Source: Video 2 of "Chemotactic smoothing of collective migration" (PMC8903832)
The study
The authors 3D-print densely packed Escherichia coli in chosen shapes inside transparent porous media made of jammed, swollen hydrogel particles in rich liquid medium (L-serine is the main nutrient and attractant). Cells can swim only through the pores between particles. The authors vary the printed shape and the pore size, and compare the experiments with simulations.

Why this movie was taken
It is one of a set of experiments differing in undulation wavelength or pore size. Here a cylinder about 1 cm long was printed with a periodic undulation of wavelength 3.4 mm, in medium of mean pore size 1.7 µm; only a section is shown. E. coli W3110 constitutively express cytoplasmic GFP (green); GFP needs oxygen to fold, so cells lacking oxygen may not be visible. Single panel: bottom-up maximum intensity projection of confocal stacks, with log-scaled intensity, at about 30 °C. The clock is printed in minutes, 0 to 810. Scale bar 500 µm.

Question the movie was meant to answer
How do the position and shape of the printed bacterial population change over time at this undulation wavelength?

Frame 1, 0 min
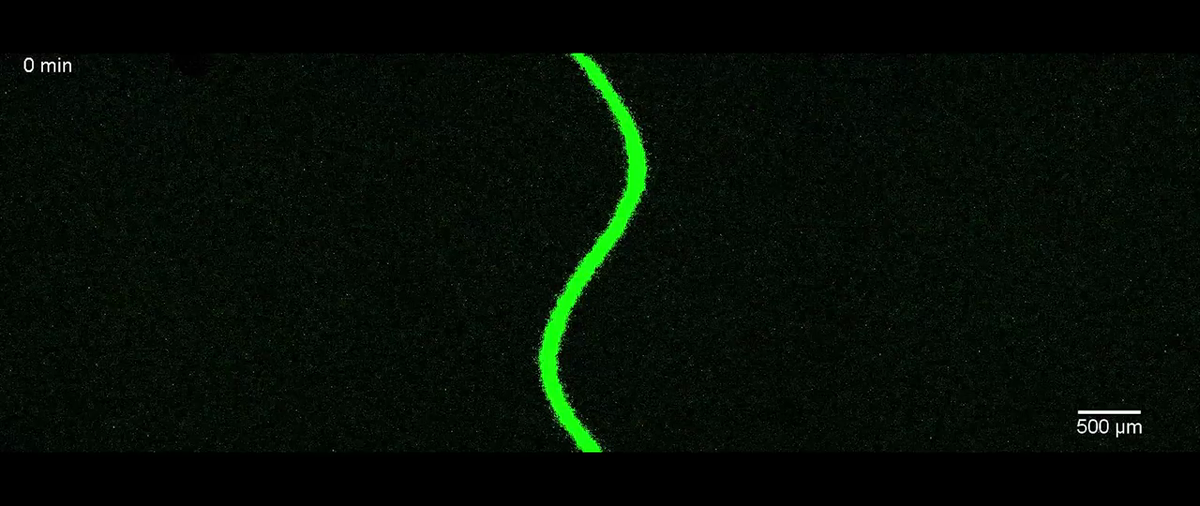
The printed *E. coli* are a dense, still-confined population that has not yet begun to spread: GFP marks a continuous cord roughly 130-150 µm wide, with slightly more than 0.7 mm between its opposite crests, and the surrounding medium shows no signal above background speckle. About one wavelength is in view. The cord is evenly bright, so its cells have mature GFP and had oxygen when it folded; the log-scaled display hides any density differences inside.

Each cell swims with rotating flagella, but in pores averaging 1.7 µm, comparable to a cell body, it is probably trapped often and moves by hops between pores. From other work, *E. coli* sense L-serine through the Tsr receptor and bias their movement up its gradient. A packed population consumes serine and oxygen faster than diffusion resupplies them, so it makes its own outward gradient, then follows it as a moving front while growing on what it meets.

The experiment asks what this collective migration does to an imposed shape. Convex crests face more fresh medium per cell than concave troughs, which could make them advance faster and exaggerate the undulation; but if strongly stimulated cells respond less, troughs could catch up and flatten it. This frame sets the starting shape for that test.

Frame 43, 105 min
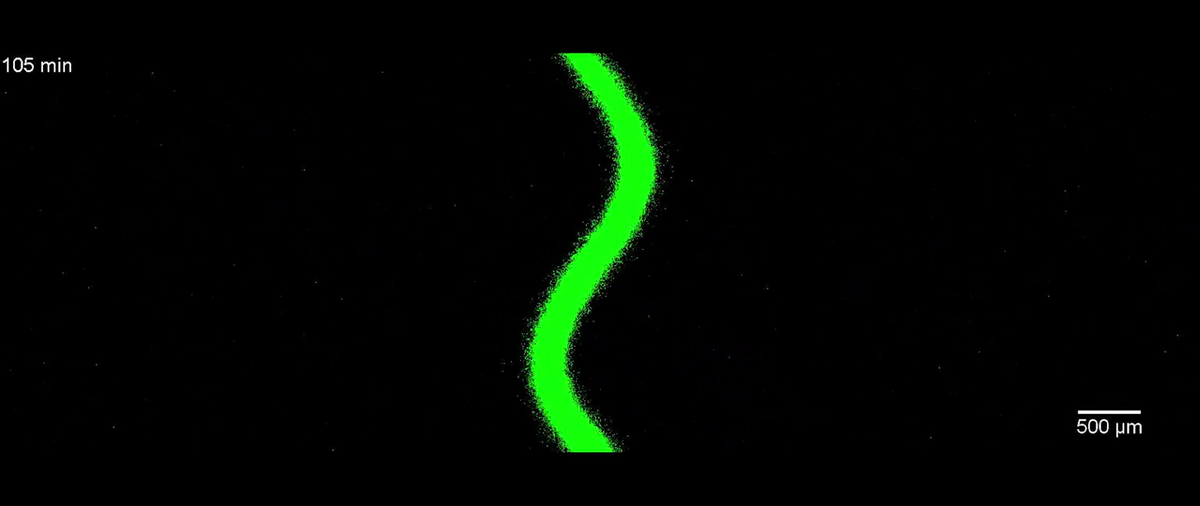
The population has begun to spread, with cells leaving both flanks of the cord at similar rates. By 15 min scattered GFP-positive cells already fringe the once-sharp edges while the dense core is hardly wider. The core then widens steadily to roughly 280 µm by 105 min, about 70 µm per side. Convex and concave edges advance by similar amounts and the centreline has not shifted, so the undulation persists without visible smoothing or amplification.

Seventy micrometres in under two hours is far slower than free swimming, as expected if pores repeatedly trap cells. Undirected hopping alone could probably carry them this far, and division would fill in the fringe behind them; the log scale makes even sparse cells count as widening. Serine consumption is probably building a gradient, but the movie does not yet separate chemotaxis from random spreading: no distinct front has detached and the interior remains uniformly GFP-bright.

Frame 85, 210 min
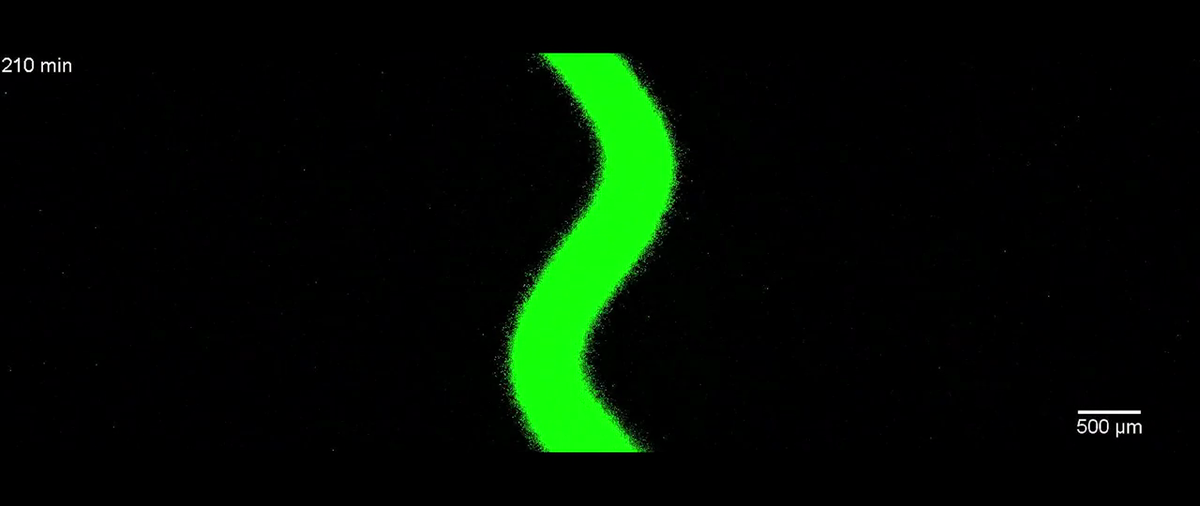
The population now spreads about twice as fast, widening from roughly 280 to 580 µm, or about 150 µm per flank against 70 µm in the previous interval. The advance is not steady: crest edges speed up from about 1 µm/min to roughly 2 µm/min between 150 and 180 min, then ease toward 1.5 µm/min, while the sparse fringe ahead of the dense body keeps nearly the same width. Pure undirected hopping should slow with time and widen the fringe, so something else is driving the edge. In simulations of a dense inoculum at similar confinement, crowding and a still-weak nutrient gradient hold back early spreading, and growth and diffusion carry it until chemotaxis takes over (PMC9119553). Here, division filling in behind the leading cells and early climbing of the serine gradient could both contribute, and the movie does not separate them.

Convex crests and concave troughs advance almost equally, and each flank still has a crest-to-trough offset of about 0.7 mm. The cells have therefore neither smoothed nor amplified the undulation; each part of the front probably still responds mainly to its local gradient. The interior remains GFP-bright, so it shows no sign yet of oxygen starvation, although log scaling and projection could mask thinning there.

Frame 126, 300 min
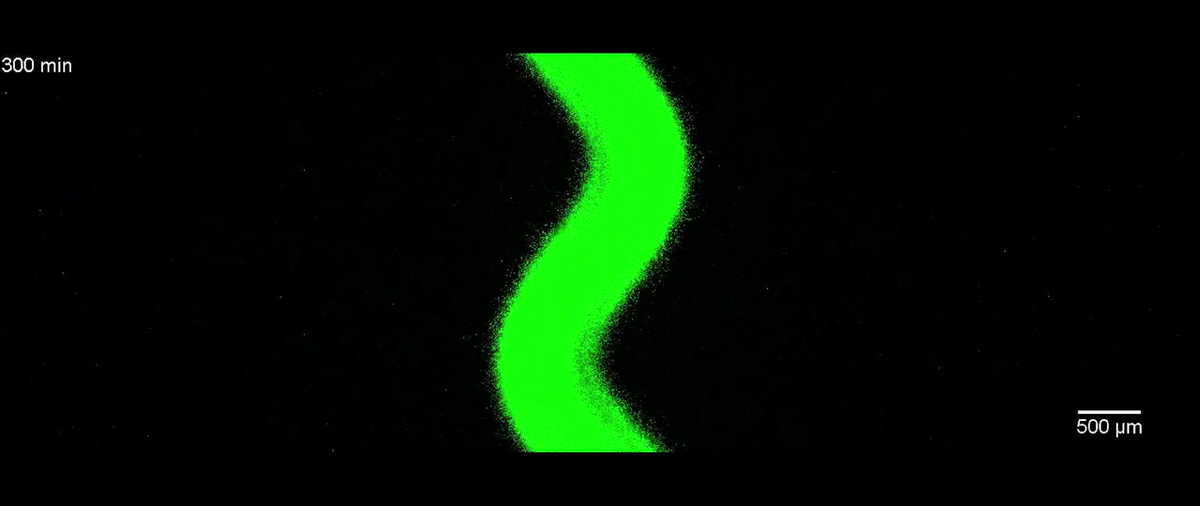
The population keeps spreading but more slowly: each flank gains roughly 100-120 µm in 90 min, about 1.2 µm/min, and the body widens to about 0.8 mm. Convex crests and concave troughs have now become different. Crests stay densely GFP-positive up to their edge, whereas from about 270 min the concave rims turn speckled, first at the lower bend, then at the upper one. Their sparse outer limit still moves outward, so each flank keeps its crest-to-trough offset of about 0.7 mm, with no net smoothing.

This is the first sign that curvature affects the cells. Cells in a trough share a pocket of medium with neighbours on both sides, so they probably deplete serine and oxygen there sooner. Low oxygen would leave newly made GFP immature and, as division dilutes older GFP, dim the cells; weaker growth or real thinning of the cells could look the same. Dimming may also make the trough front look further back than it is.

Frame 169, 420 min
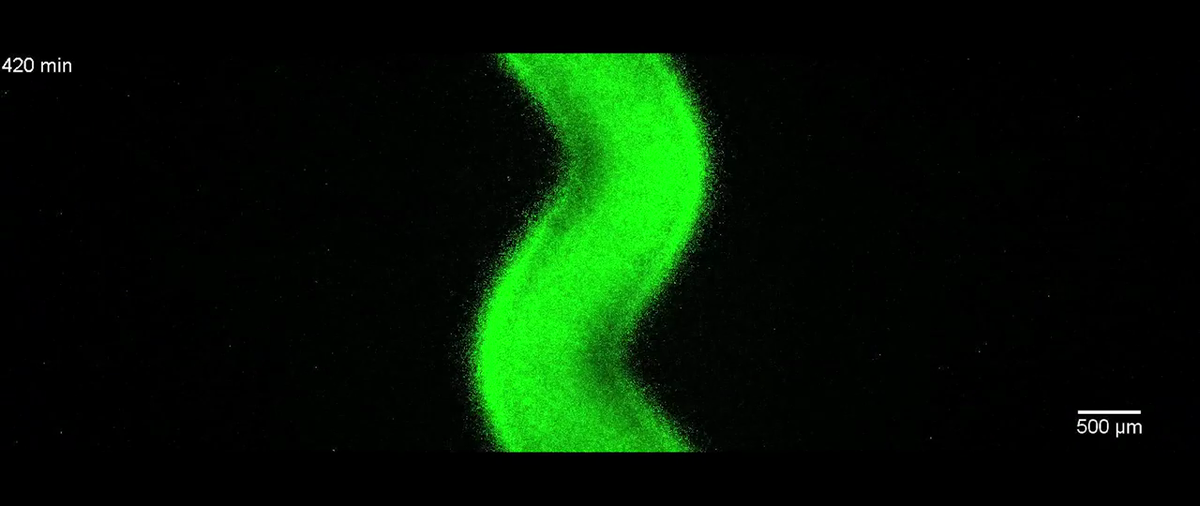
The troughs are probably starting to catch up with the crests. Since 300 min the outer edges of the troughs have advanced roughly 200-230 µm and those of the crests about 150-200 µm, so each flank's crest-to-trough offset has shrunk slightly from just over 0.7 mm. The edges are diffuse, and a denser contour shows no change yet, so this smoothing is tentative. Crests meet more serine, which may bring their receptors closer to saturation and weaken their chemotactic response; trough cells, in depleted medium, may respond more strongly.

The dimming in the troughs is now organised: from about 375-390 min a faint, slightly brighter line of cells leads each trough, with a dimmer band close behind it. Along the straighter stretches a brighter rim likewise lies outside a dimmer band by 405-420 min. A front is therefore beginning to separate from the cells behind it, first in the troughs, as expected if shared medium is depleted there soonest. By 420 min speckling spreads through most of the interior. Mature GFP is stable, so low oxygen alone would not dim existing cells; dilution by growth or outward departure of cells probably contributes. The troughs' dimness therefore does not mean they are lagging.

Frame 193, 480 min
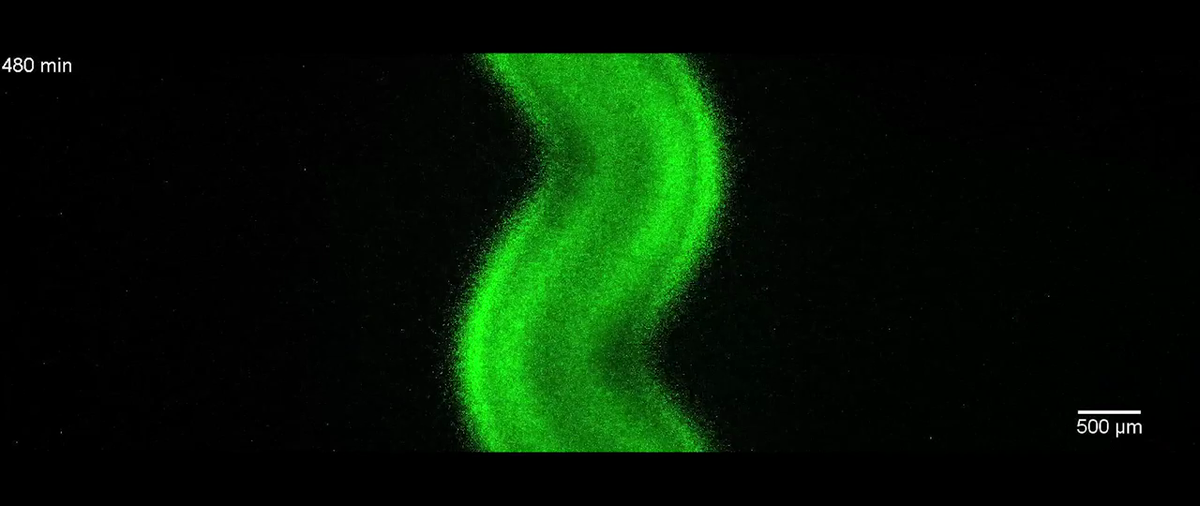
The population is resolving into a moving front with a fading interior. GFP dims progressively from the core outward between 435 and 480 min, while a narrow rim at the convex crests stays bright, so this is not uniform bleaching. Behind each crest rim, a dimmer gap separates a second bright band that runs into the straighter stretches. The outer rim is probably a chemotactic front of cells with serine and oxygen. The inner band could be a second group following another nutrient or oxygen, or slower cells left behind; the movie cannot say. The core is probably losing signal through outward departure, poor growth and low oxygen together.

The troughs keep catching up: concave edges advance roughly 170-210 µm, crests about 130 µm, cutting the offset to about 0.6 mm. This strengthens the earlier tentative smoothing. The trough cells remain the dimmest yet move fastest, consistent with a stronger response in depleted medium, though geometric crowding of trough cells could also contribute.

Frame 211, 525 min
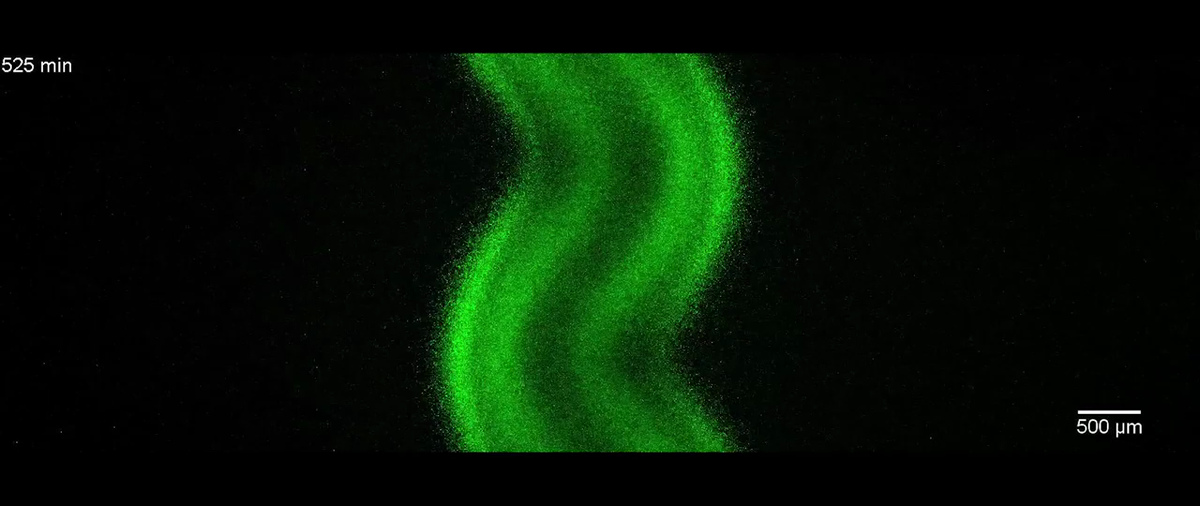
The population is hollowing out into two outward-moving halves. A dark lane opens along the core by about 495-510 min and deepens by 525 min, flanked on each side by a GFP-bright inner band that follows the undulation. At both crests this band drifts outward but lags the rim, by roughly 70-100 µm against about 130 µm, and it dims as it goes. It is therefore not keeping pace as a second front would; slower cells, or cells shed by the front, fit better. In other work at this pore size, migrating pulses leave cells behind at low density (PMC9119553). A mobile zone of growth or mature GFP would look similar, and the dark lane may still hold nonfluorescent cells.

The front is also speeding up: crests advance roughly 130-145 µm in 45 min, about 3 µm/min against 2 before, consistent with established chemotactic migration. Troughs advance about 165-195 µm, so smoothing continues, to an offset of roughly 0.55-0.6 mm. In the troughs a thin, faint rim now leads a dimmer gap, with the inner band behind it: cells there have formed a front of their own and are still advancing despite weak GFP.

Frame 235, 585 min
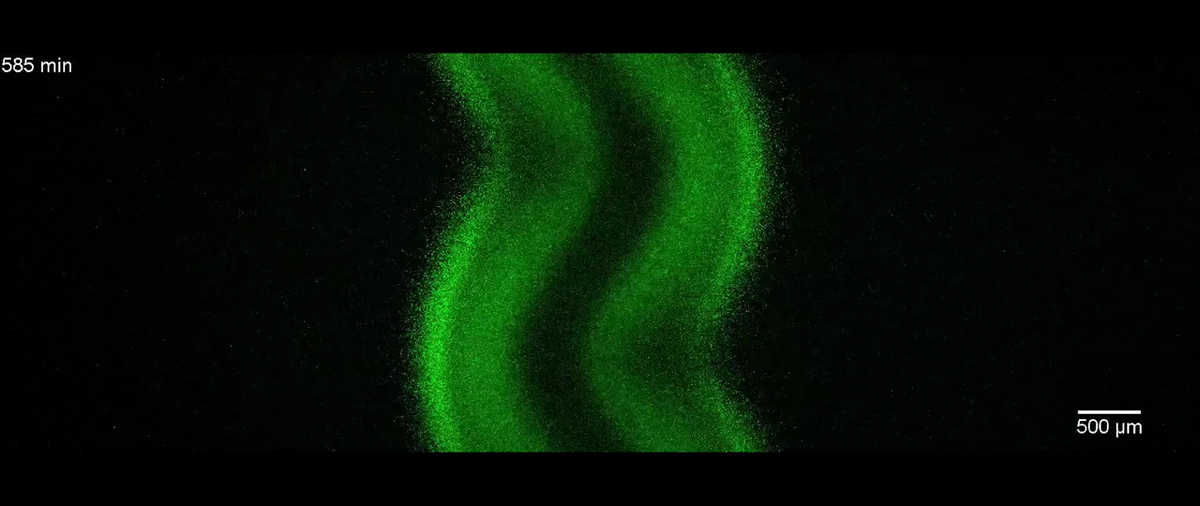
The population is now visibly smoothing its undulation. Trough cells advance roughly 290-370 µm in 60 min, against about 190-220 µm at the crests, so the mean crest-to-trough offset falls by more than 0.1 mm, to roughly 0.45 mm. The difference now exceeds edge uncertainty. Crest speed is about 3.5 µm/min, as expected of an established travelling front. The faster trough cells remain dim, consistent with the idea that crest cells, probably meeting more serine, respond less strongly.

Between the two halves, the GFP-poor lane widens from about 0.5 to 0.6 mm and loses more than half its displayed signal, through departure of cells, loss of GFP signal, or both; it still lies clearly above the surrounding medium, so it is not empty. The inner band broadens instead of moving as a unit: at the lower crest its leading side keeps up with the rim, but its rear boundary moves less than 50 µm. That fits a lengthening trailing zone of cells behind the front, its rear limit perhaps set by oxygen or nutrient supply, better than a compact second migrating group.

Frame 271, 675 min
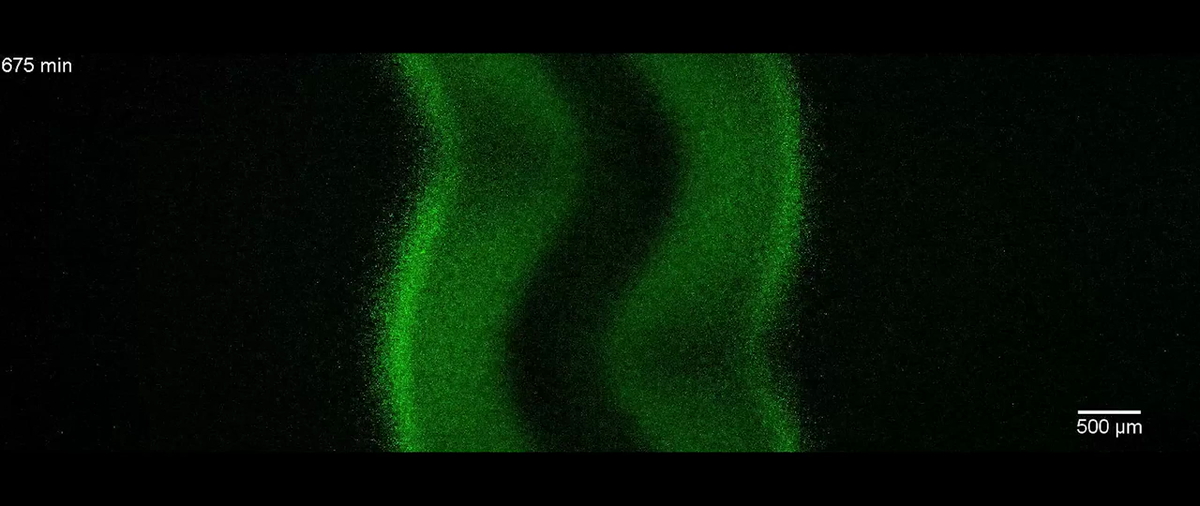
The population keeps smoothing its leading edge while its interior retains the printed shape. Crest cells advance roughly 270-350 µm in 90 min, between 3 and 4 µm/min, while trough cells cover about 360-460 µm, so the mean crest-to-trough offset falls from about 0.45 to 0.35 mm. An image seam clips one crest, so its flat edge is not evidence of smoothing.

The thin GFP-positive rim leading both troughs now stands out and joins the crest rims into a continuous front. It has not brightened; the cells behind it and the crest rims have faded around it. Trough cells therefore hold their GFP signal while migrating, probably because growth at the front offsets spreading and keeps some cells in oxygenated, serine-bearing medium.

The GFP-poor lane widens to roughly 0.8 mm, yet its borders keep an undulation of nearly 0.7 mm. Flattening is therefore happening at the migrating front, where cells respond to local gradients, rather than throughout the population. At the crests, the trailing band's rear boundary moves only about 120-150 µm, so the band broadens further, supporting a trailing zone over a compact second group.

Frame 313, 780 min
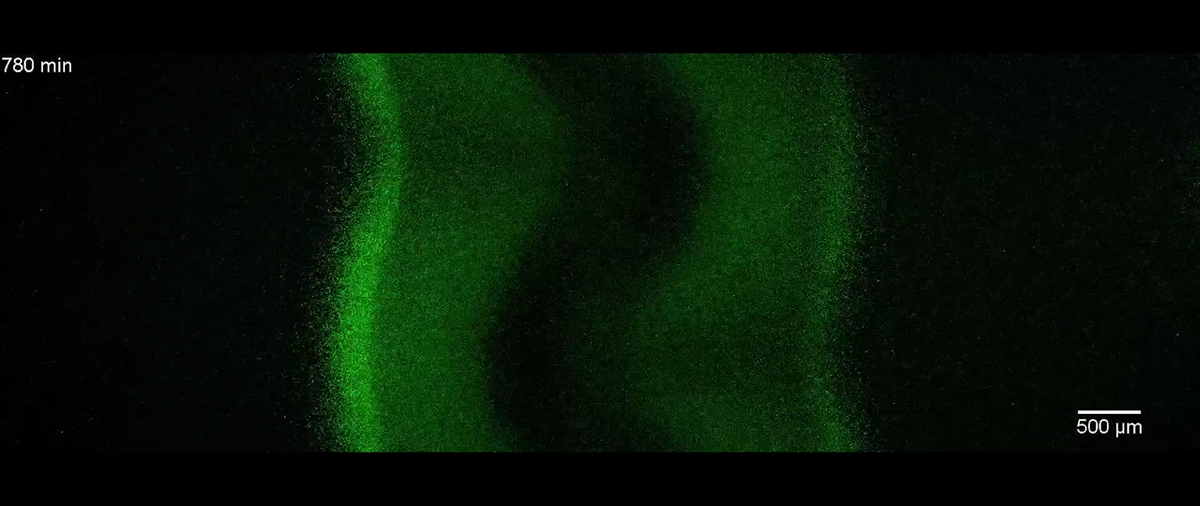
The migrating front is close to erasing the printed undulation. Trough cells advance roughly 480-540 µm in 105 min, against about 390-470 µm at the crests, so the mean crest-to-trough offset falls from about 0.35 to 0.25-0.3 mm. Crests now move at about 4 µm/min and troughs nearer 5, which fits the proposed stronger response in serine-poor troughs, though the movie measures neither serine nor receptor response.

On one flank the GFP-bright rim broadens at the crest from roughly 0.25 to 0.35 mm and runs continuously through the former trough, where it is paler but equally wide. Cells there probably accumulate by division and gradient-following, with oxygen enough to mature GFP. The opposite rim dims further; its fading began before it reached the image seam, so the seam may exaggerate the asymmetry but does not fully explain it.

Behind both fronts the trailing cells fade, most strongly behind the troughs, where the lane's border becomes hard to place. At the crests the lane keeps its strong undulation, its borders shifting about 160-190 µm. The trailing population thus still records the printed shape, while smoothing remains a property of the leading cells.

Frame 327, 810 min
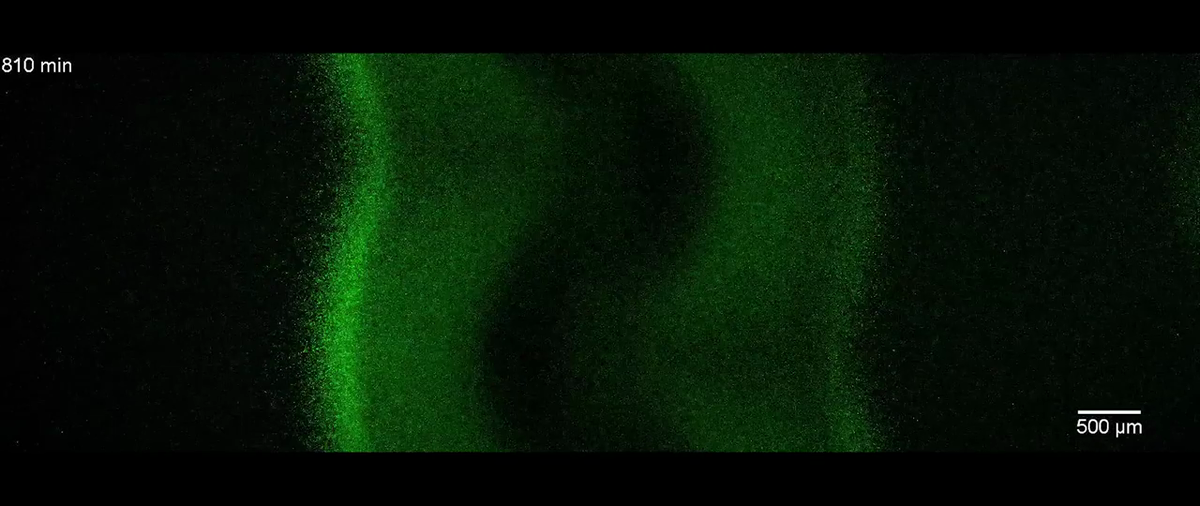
The migrating fronts keep moving outward without changing behaviour. Crest and trough cells each advance roughly 110-150 µm in 30 min, about 4-5 µm/min, and the offset stays near 0.25 mm. Any further smoothing is within the error of these diffuse edges. The brighter flank's rim keeps its strength at both crest and former trough, and widens slightly in the trough.

The trailing cells' inner borders retreat only about 60-100 µm at their crests and keep the printed undulation.

Overall, the crest cells have travelled about 1.85 mm and the trough cells about 2.3 mm, which cut the offset from just over 0.7 mm. That supports self-smoothing by chemotaxis, probably because receptors respond less where serine is higher, though the movie does not test this.

From about 780 min, faint GFP signal enters at the far field edge, millimetres ahead of one front, and brightens and reaches further in by 810 min. It is probably a separate population, not cells from this one; its origin is unknown.

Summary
The printed *E. coli* spread as a collective. Trapped by tight pores, the cells probably deplete serine and oxygen locally, climb the gradient they create and divide as they go. The cord kept its shape at first: both flanks advanced almost equally, briefly reaching about 2 µm/min around 150-180 min, then slowing to about 1.2 µm/min by 300 min. GFP faded at the concave rims from about 270 min, and from about 375-390 min a faint front began to separate there, before any did at the crests. Between 420 and 525 min the population became two outward-moving fronts, with bright rims at the crests, fainter rims in the troughs and a darkening core. The crests sped up to about 3 µm/min, then 4, and the troughs moved faster still. By 810 min crest cells had travelled about 1.85 mm and trough cells about 2.3 mm, so the fronts were nearly flat while the GFP-poor core kept the printed curve. Steady fronts and a depleted core fit chemotaxis, but the movie measures neither serine nor oxygen.

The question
At a 3.4 mm wavelength the population splits into two fronts that move apart, and each smooths its undulation. The crest-to-trough offset stays just over 0.7 mm through 300 min, then falls to about 0.6 mm at 480, 0.45 mm at 585, 0.35 mm at 675 and 0.25-0.3 mm by 780-810 min. Trough cells catch up; crest cells never retreat. The movie answers this clearly for position and shape: compare 0, 300, 480, 675 and 810 min. Smoothing is incomplete, and diffuse edges, dim troughs and an image seam limit precision. The cause is only partly addressed: weaker responses where serine is higher would fit, but are not tested. In the companion experiment at 0.8 mm wavelength and the same pore size, one flank keeps only about 40% of its offset by 450 min, when most of it remains here, so the longer undulation smooths more slowly.

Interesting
1. Smoothing is delayed. The offset holds for about 300 min and falls fastest after the core dims and the fronts speed up, so smoothing may require an established chemotactic front. The timing is fairly certain, the cause is not. Crowding and a weak early gradient could cause the delay, as in models of dense inocula (PMC9119553). Test: print nonchemotactic, motile mutants and cells lacking Tsr, and image serine consumption.

2. The front separates first in the troughs, where cells are dimmest, and a faint rim leads each trough from then on; it stands out later because the cells behind it fade. The authors' simulation at this wavelength also detaches first in the trough. Earlier depletion of shared serine and oxygen could explain both the early front and the dimness; low cell density is an alternative for the dimness. Confidence is moderate. Test: an oxygen sensor plus an oxygen-independent fluorescent reporter.

3. A second bright band appears behind the crest rims by about 480 min, lags them, then broadens into a trailing zone whose inner border still carries the printed curve at 810 min. It is probably cells shed by or slower than the front, as pulses at this pore size leave cells behind (PMC9119553); cells following oxygen or another nutrient, or a limit of growth or GFP maturation, remain possible. Confidence is moderate. Test: an *aer tsr* double mutant, single-cell tracking, and re-oxygenation with viability staining of the dark core.

